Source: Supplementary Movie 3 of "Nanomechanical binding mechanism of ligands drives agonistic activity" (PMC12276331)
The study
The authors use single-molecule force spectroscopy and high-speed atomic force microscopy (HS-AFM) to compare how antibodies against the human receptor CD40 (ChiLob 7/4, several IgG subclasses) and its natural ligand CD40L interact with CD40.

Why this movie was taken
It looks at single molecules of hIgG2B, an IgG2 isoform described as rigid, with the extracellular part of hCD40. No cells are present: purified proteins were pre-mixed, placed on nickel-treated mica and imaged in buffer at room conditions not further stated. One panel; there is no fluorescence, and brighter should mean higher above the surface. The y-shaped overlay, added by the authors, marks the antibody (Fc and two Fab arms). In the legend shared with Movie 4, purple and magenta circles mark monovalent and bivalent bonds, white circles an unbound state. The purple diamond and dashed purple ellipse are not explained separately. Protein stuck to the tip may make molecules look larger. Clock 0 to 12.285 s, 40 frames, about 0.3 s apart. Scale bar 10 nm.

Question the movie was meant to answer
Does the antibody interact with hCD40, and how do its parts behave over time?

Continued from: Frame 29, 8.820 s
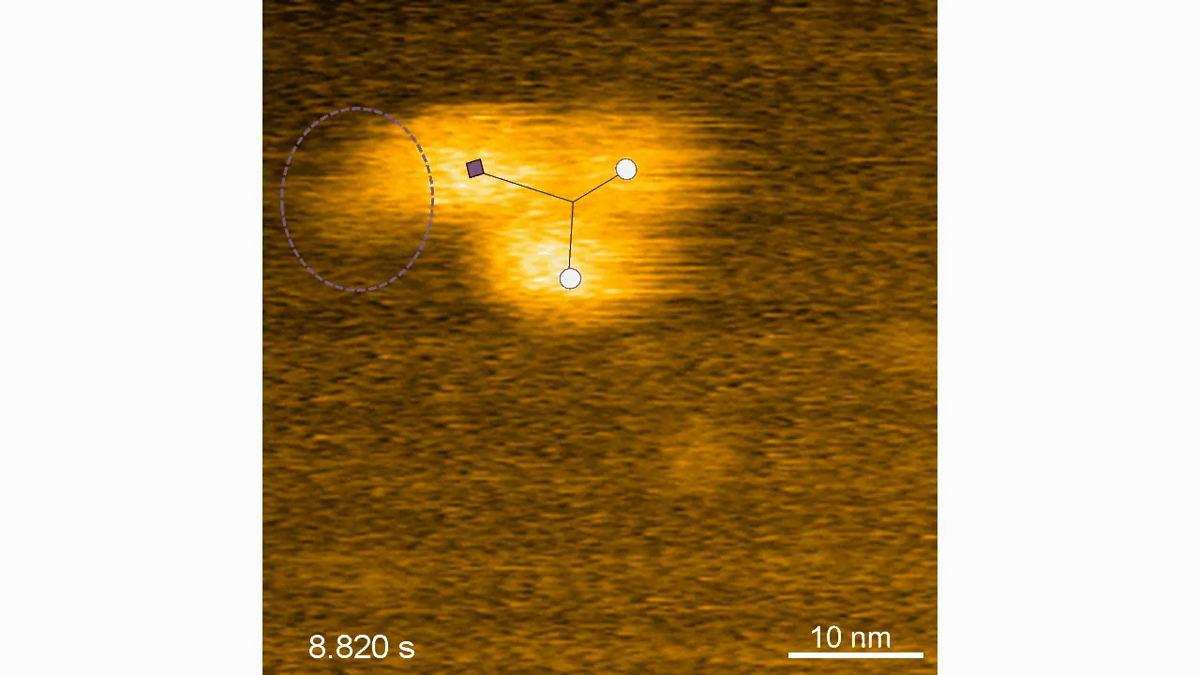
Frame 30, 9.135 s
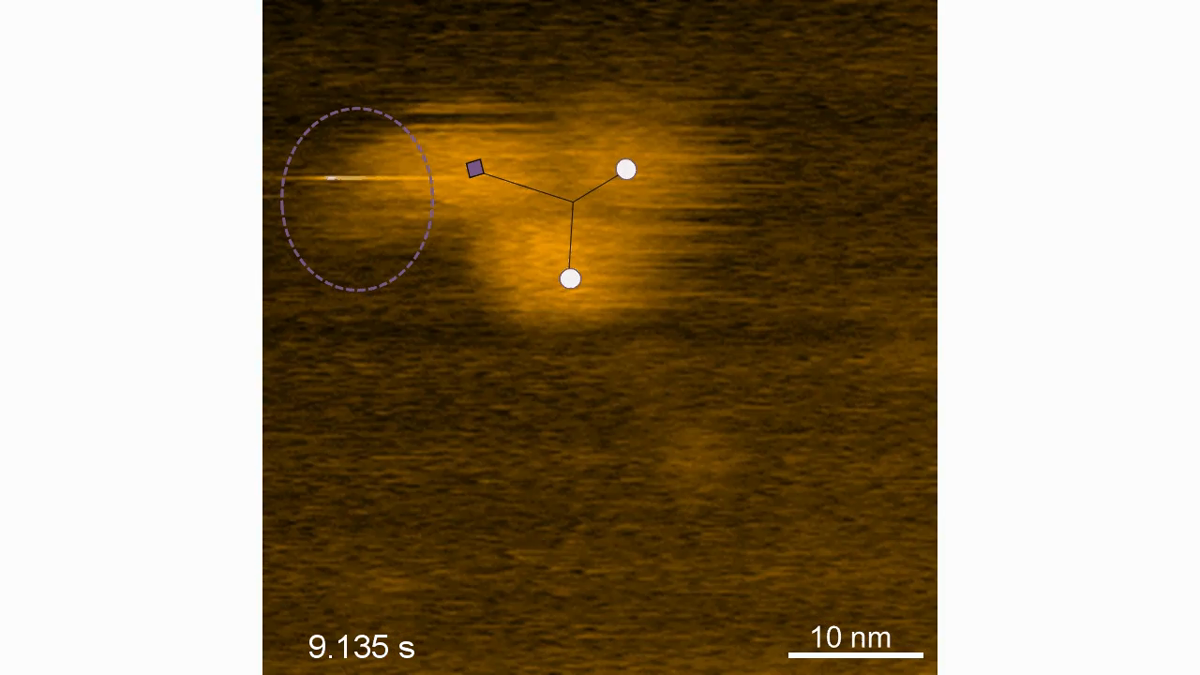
The antibody keeps its turned pose and its single CD40 contact for a fourth scan: the three lobes lie where they were, the authors' Y is unchanged, and one Fab stays marked as bound. This adds weight to a real second resting position on the mica. The whole complex looks lower, but the background darkens too as a tall spike appears, so the height scale was probably stretched, as at 1.575 s.

This time the spike crosses the CD40-like mass itself. It fills only about one scan line, a few milliseconds, and the mass continues on both sides of it and still joins the bound Fab. A loosely held part of CD40 may have briefly jumped or caught the tip, but a passing molecule or feedback glitch would look the same, so neither new binding nor release can be inferred. Dark streaks cutting the bound Fab's outer edge suggest brief disturbance there too, without lasting displacement. The presumed free Fab stays smooth, as if still held on the mica.

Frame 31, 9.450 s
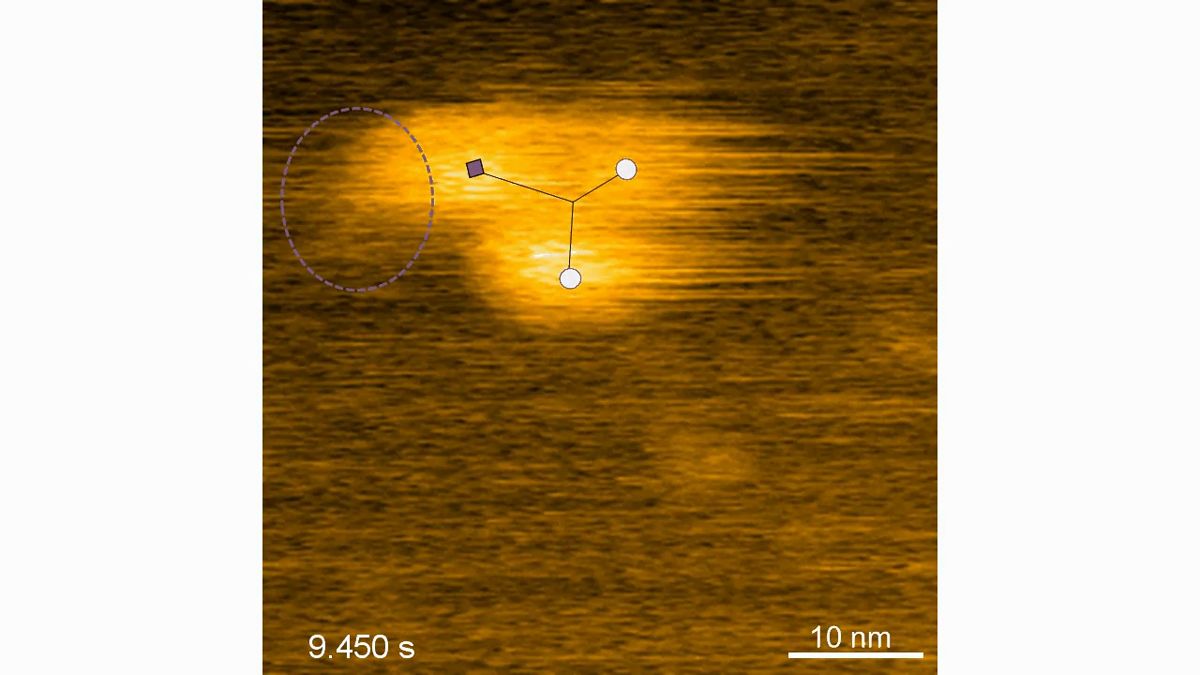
The antibody keeps its turned pose and its monovalent contact for a fifth scan: the three lobes and the authors' Y stay in place, with one Fab marked as bound. Its apparent height recovers together with the background once the spike has gone, so the previous dimming was again a height-scale effect. The dark cuts along the bound Fab's outer edge have also gone without displacing it, so that disturbance was brief.

The CD40-like mass is still joined to the bound Fab, so the spike left no visible sign of new binding or release. Its inner part merges with the Fab tip while its outer part stays low and diffuse, as expected of CD40 held at one end, though the height map doesn't identify it.

The presumed free Fab and the bound Fab now stand highest. Streaks trail several nanometres from the same side of the free Fab and the presumed Fc, making slow tip tracking more likely than both lobes wobbling together.

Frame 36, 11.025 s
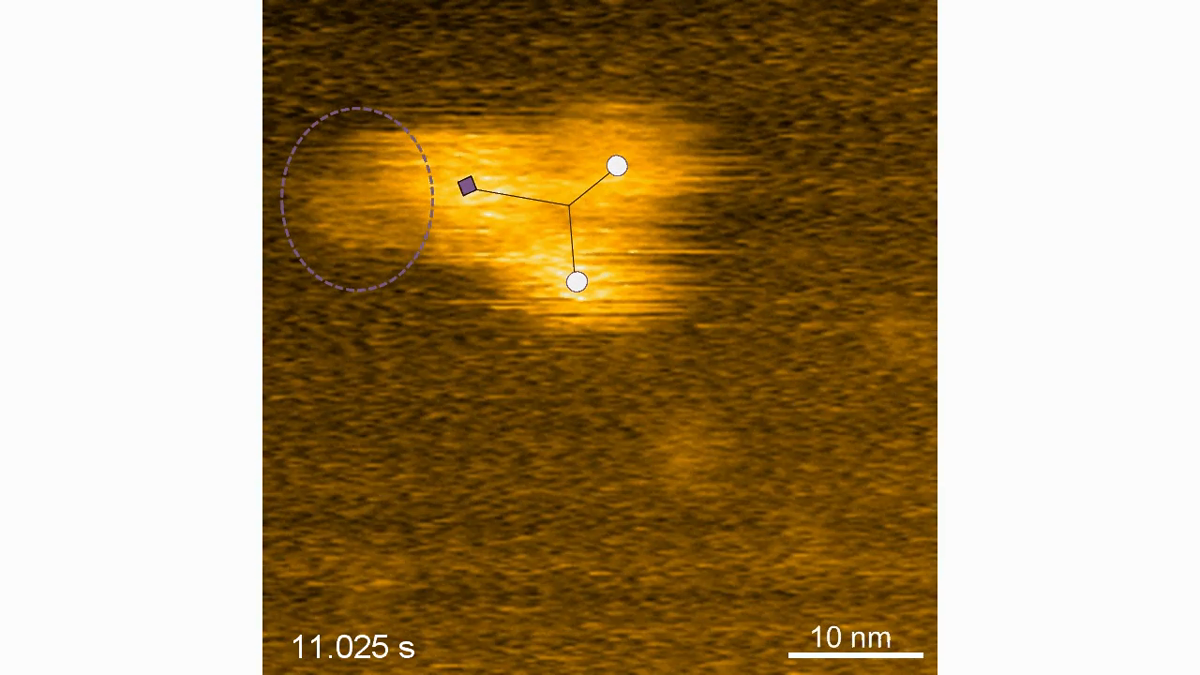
The antibody holds its turned pose until 10.710 s, about 2.5 s in all, then pivots part-way back by 11.025 s, still with CD40 at one Fab only. The bound Fab moves about 1.4 nm and the presumed free Fab shifts away from it, opposite to the slight shift of the faint surface feature, so this isn't drift. All three arms of the authors' Y turn by about 8° with the angle between the Fabs unchanged, again fitting a nearly rigid body. Stopping short of the original pose suggests a range of surface orientations, not just two.

Before the pivot, the free Fab becomes restless again from 10.080 s and its cleft from the bound arm blurs at 10.395 s, so its hold on the mica was probably loosening. However, the trailing streaks beside it and the presumed Fc shorten as the background grows grainier, suggesting altered tip tracking, which could also have prompted the turn.

The CD40-like mass spreads further into the ellipse and shifts by about 1 nm with the bound Fab, and it stays joined, so their contact survives another pivot.

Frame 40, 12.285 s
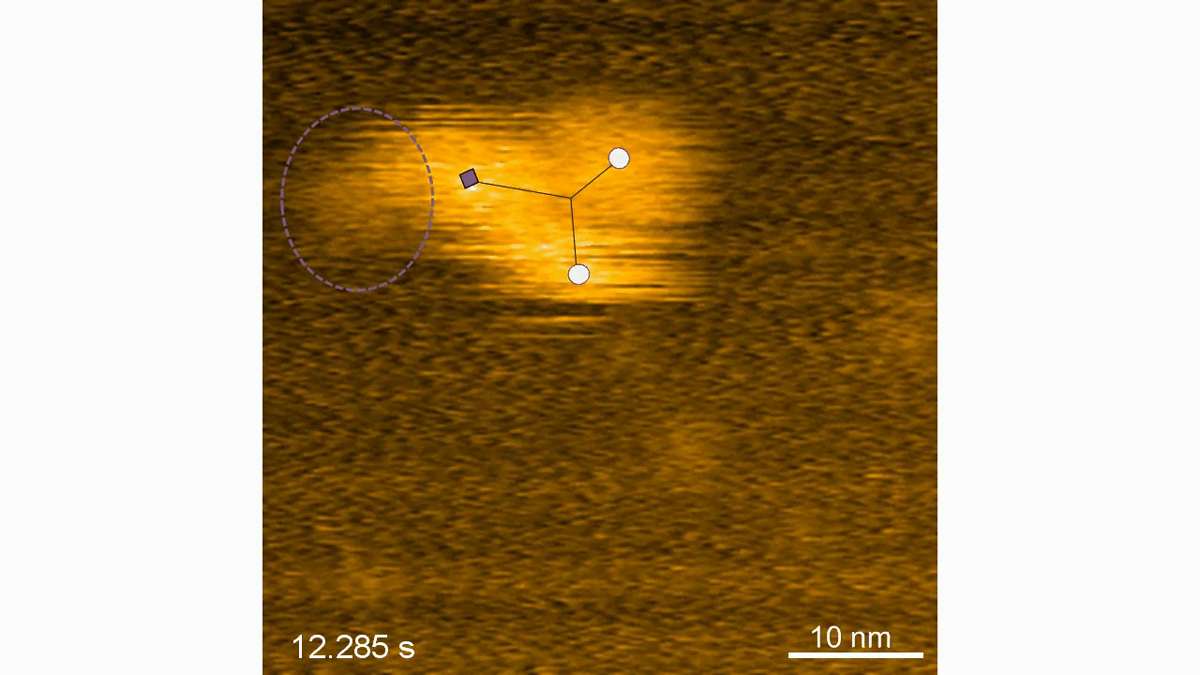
The antibody turns back to its fully turned pose, then returns, and the movie ends with CD40 still marked at one Fab and none at the other. Between 11.025 and 11.340 s all three arms of the authors' Y rotate about 8°, with the angle between the Fabs unchanged. They hold there for another scan, swing about a third of the way back by 11.970 s and regain the 11.025 s orientation by 12.285 s, while the faint surface feature stays put. Small reversible rotations of a nearly rigid body on weak surface contacts remain the best reading, though tip pushing could drive them.

The presumed free Fab streaks heavily throughout, and in the last scan it looks cut off at its outer end, with isolated streaks where it lay before. Its end probably jumped between scan lines, or the tip lost it.

The CD40-like mass dims slightly but stays joined to the bound Fab, as it has throughout. The movie therefore supports a lasting monovalent contact at one Fab tip, without the image itself proving that the partner is CD40; surface adsorption may also contribute to the apparent rigidity.

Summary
An IgG recognises antigen through the tips of its two Fab arms, which a hinge joins to Fc. Here one hIgG2B lies on mica with a lower mass, marked by the authors as its CD40, at the tip of one Fab. That monovalent contact is visible from 0 s and lasts through every scan to 12.285 s, while the other two lobes, Fc and the free Fab, stay marked unbound. Until about 5.7 s the antibody mainly drifts with the surface, and one lobe, probably the free Fab, intermittently streaks. It then makes reversible turns: from 5.985 to 6.615 s, nearly back by 6.930 s, and further at 8.190 s. It holds that pose until 10.710 s, then turns part-way back and forth until the end. At the first turn the drawn angle between the Fabs closes slightly, from about 115° to 109°; afterwards the arms turn together. In the turns at 5.985 and 8.190 s the bound Fab swings 2–2.5 nm while CD40 hardly moves at first. A nearly rigid antibody rocking on weak surface contacts, pivoting at its CD40, explains this best, although tip pushing could drive it. Dimming at 1.575 and 9.135 s was probably a height-scale effect, not dissociation.

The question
The movie answers it largely yes. A mass keeps contact with one Fab tip throughout, surviving the turns between 5.985 and 9.135 s and still joined at 12.285 s. The companion movies show how to read the markers: a circle that is never marked bound is Fc, and diamonds that change with binding are Fabs, so the diamond here marks a monovalently bound Fab. In companion Movie 4 the bond marking switches several times within 13 s; here it never changes, and no frame shows binding or release. Because the complex was pre-mixed, the movie shows a bond that lasts at least 12 s, not how it formed. Height alone can't identify CD40, nor settle which circle is Fc; the shorter drawn arm suggests the quieter lobe. For the parts, one lobe is restless, the other quieter, and the arms turn together with little hinge bending (compare 0, 6.930, 9.135 and 12.285 s).

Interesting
1. CD40 stays while its Fab swings. At 5.985 and 8.190 s the mass keeps its place as the bound arm moves, then shifts about 1 nm later. The Fab–CD40 contact may act as a joint, or CD40 may be held by the nickel-treated mica and anchor the antibody. I am confident of the contact, moderately so of the lag. Repeating this with CD40 on a fluid membrane, and with a non-binding IgG2B, would separate these.

2. The arm angles change by only about 7° during turns of roughly 10–20°. This could reflect the hinge, which might keep bound receptors close, but adsorption or the drawn overlay could impose it. My confidence is moderate for the turning and low for the hinge as cause. Blind lobe tracking in many molecules, at several tip forces, against a flexible-hinge isotype would test it.

3. The lobe that streaks repeatedly, and looks cut off at 12.285 s, is probably the unbound Fab. Having no CD40 to hold could leave it looser, or the tip may disturb it more. My confidence in a molecular cause is low. Changing scan direction, speed and force, and comparing bivalently bound antibodies, would show whether the restlessness belongs to a free arm.

